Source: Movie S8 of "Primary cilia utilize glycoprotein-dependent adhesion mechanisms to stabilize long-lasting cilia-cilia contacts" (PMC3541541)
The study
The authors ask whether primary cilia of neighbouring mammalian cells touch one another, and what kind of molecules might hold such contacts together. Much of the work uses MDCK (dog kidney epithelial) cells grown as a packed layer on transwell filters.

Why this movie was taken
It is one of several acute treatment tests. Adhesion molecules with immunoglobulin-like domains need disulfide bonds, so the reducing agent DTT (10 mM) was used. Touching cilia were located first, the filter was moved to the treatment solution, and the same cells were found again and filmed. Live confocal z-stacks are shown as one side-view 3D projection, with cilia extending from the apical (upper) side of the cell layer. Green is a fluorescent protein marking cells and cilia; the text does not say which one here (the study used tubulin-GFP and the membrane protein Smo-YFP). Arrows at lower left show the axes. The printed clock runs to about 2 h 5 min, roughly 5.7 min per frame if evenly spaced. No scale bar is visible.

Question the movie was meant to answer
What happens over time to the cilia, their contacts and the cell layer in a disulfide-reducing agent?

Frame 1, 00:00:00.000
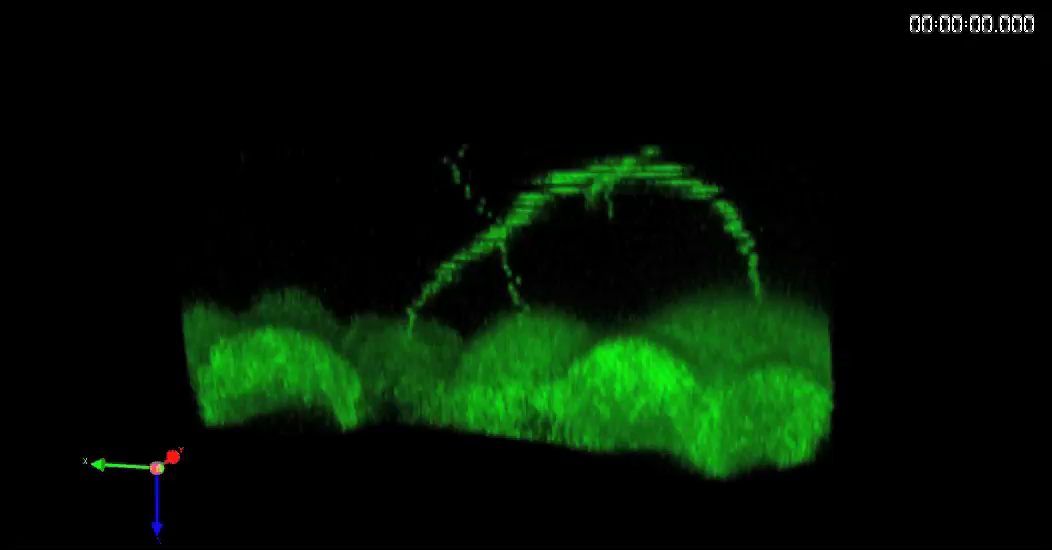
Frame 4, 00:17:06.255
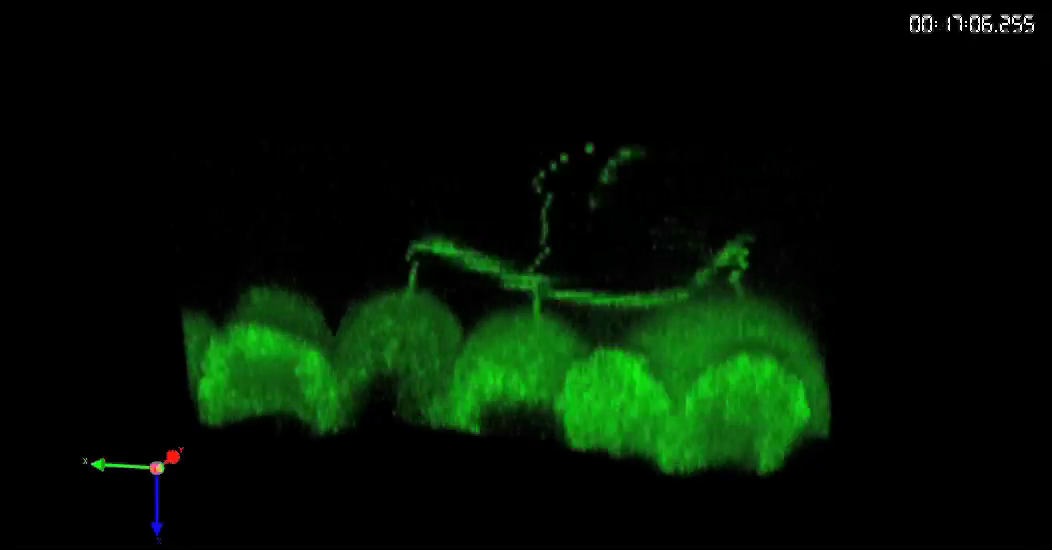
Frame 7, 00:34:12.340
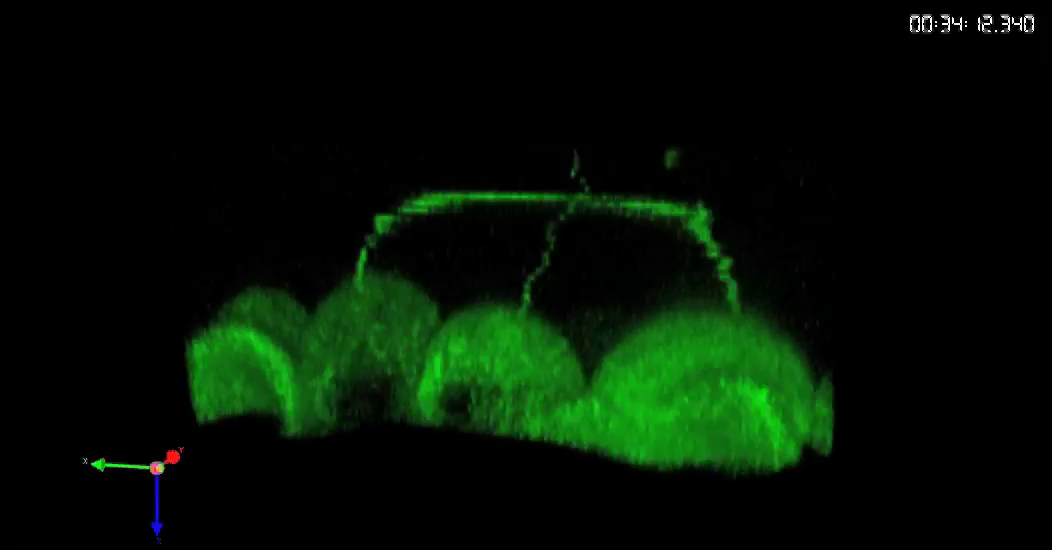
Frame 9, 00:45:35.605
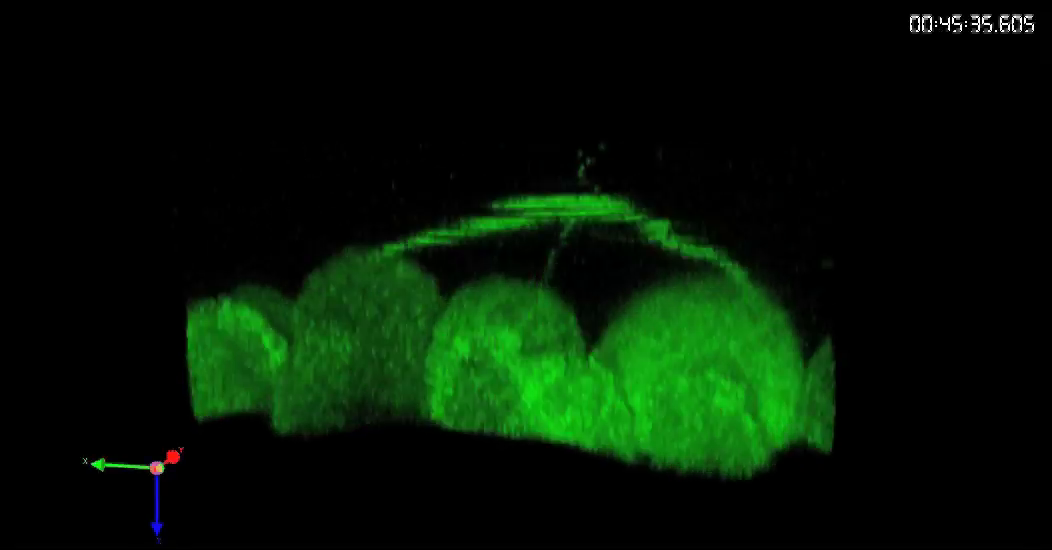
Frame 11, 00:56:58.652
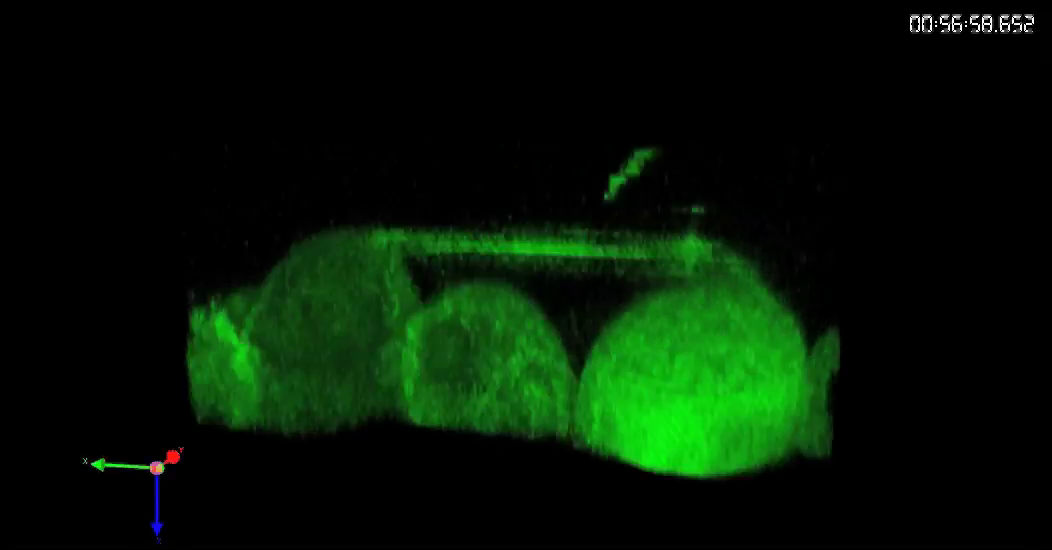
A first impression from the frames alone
The cilium-to-cilium link outlasts the lateral organisation of the epithelium in DTT. Frames: the span stays continuous through frame 16 (about 85 min), while the cells round up and the clefts deepen almost to their bases by frame 15. Only in frame 17 (about 91 min) does the bright cell's cilium end in a free tip. Inference: the link is not quickly released by reduction. Its disulfides may be inaccessible, it may not depend on them, or it may be physically entangled or membrane-fused. A contact more robust than the cell layer is unexpected for a fragile sensory organelle. There is one field, no untreated control, and an unknown delay before clock zero.

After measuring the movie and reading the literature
Touching cilia outlast cell rounding in DTT
In kidney cells treated with a disulfide-breaking chemical, the one bridge of touching cilia that was filmed lasted about 85 minutes while the cells beneath rounded up, then came apart; the paper itself already reports persistence for more than an hour.

First, the limits. There is one DTT movie and one contact, with no untreated movie of the same setup, no test that DTT acted at the contact and no single optical sections. None of these can be supplied from the files.

Two kidney cells, with a third between them in this view, are joined by a bridge of cilia. It is continuous in 16 of 16 frames to about 85 minutes; the same trace loses it in the later frames tested, so it can detect a break. By frame 17, about 91 minutes, the bright cell's cilium has a free tip. The first reader's timing is right.

Underneath, the notch between the middle and bright cells deepens from about a quarter of the layer's height to half by 34 minutes and about 0.6 by frame 15. 'Almost to their bases' is too strong, and the left and middle cells stay side by side. Loss of lateral contact is inferred from shape. The bridge is straight in projection from about 51 minutes, as if pulled taut; tension itself was not measured.

Other treatments show the same order. In calcium chelation (S6), 2 of 2 pairs that I followed survive about an hour of rounding and then part, at 84-94 and 105-115 minutes. In trypsin with EDTA (S7), 1 of 1 still looks joined at 62 minutes. This favours a link that does not yield quickly to reduction.

The same counts also cut the other way. All 3 of 3 treated contacts followed past 62 minutes broke before two hours, below the shortest untreated duration in the paper. Treatment, or the rounding it causes, may shorten contacts. Because EGTA does this without reduction, DTT chemistry need not be the cause, but a slow effect is not excluded. Survival also does not rank the strength of cilia links against cell junctions, which carry different loads.

The source paper already states the finding: contacts outlast the DTT-induced change in cell shape for more than an hour. Figure 4B shows this field, and its last panel shows the separated cilium. That panel, labelled 91 minutes, looks like frame 18, clock 96:51, judged by eye. The paper offers inaccessible or multiple adhesion molecules, and Figure 3 argues against fusion.

What is left is small: a break time, straightening before it, and no visible left-cell cilium in 7 of 7 later frames. The search behind that last point is weak, since the detector also missed the curved bridge in frames 2-4. Two-colour partners, single sections and vehicle controls would settle it. I found no independent test of DTT on cilia contacts.

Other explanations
(1) DTT weakens the link slowly. For: break at 85-91 min, below the shortest untreated duration. Against: 2 of 2 EGTA pairs also broke before 2 h without a reducing agent, so rounding suffices. 0.3; can coexist with the best explanation. (2) Overlap in depth only. Against: the span moves, flattens and straightens as one line for 16 frames, and contacts were pre-located. Single slices not available. 0.05. (3) One long bent cilium. Against: stalks rise from both cells in frames 3-7; the freed cilium in frame 17 is about 267 px against about 400 px for the frame-16 bridge plus its continuation over the bright cell (hand endpoints). For: no left-cell cilium is seen after the break. 0.07. (4) Membrane fusion. Against: Figure 3 and the text show distinct cilia by SEM and no SmoYFP/SmoCFP mixing; untested in this contact. 0.03. (5) Twisting or entanglement: the text reports twisting in a few cells; not resolvable here. 0.1. (6) DTT inactive, imaging stress causing rounding: no vehicle movie. 0.1.

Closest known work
PMC3541541 (opened; the source): same contact, same conclusion. Left as new: only the break time, the straightening, and the count of late breaks in S6 and S8. PMC11502866 (opened, passages): static cilia-cilia contacts in pancreatic islets; no reducing agent or junction loss; cites the source. PMC7759384 (opened, passages): N-glycans set Chlamydomonas flagellar adhesion force to surfaces; no primary cilia, no reducing-agent test in the passages returned. PMC12021028 (search result only): ciliary glycocalyx and adhesion.

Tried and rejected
Cleft depth at 20 and 30 grey: confounded by bridge and haze. Left-middle cleft as a second measure of lateral loss: no trend, against general separation. Span brightness as a test of two overlapping cilia: middle often brighter (frames 9, 11, 13) but cell glow and projection steps prevent a reading. Stump search after the break: no left cilium found, but the detector missed the bridge in frames 2-4, so the negative is weak. Ridge path in frames 19 and 21 crosses cell texture; only its departure from the corridor is used. Searches found no independent DTT/cilia-contact test.

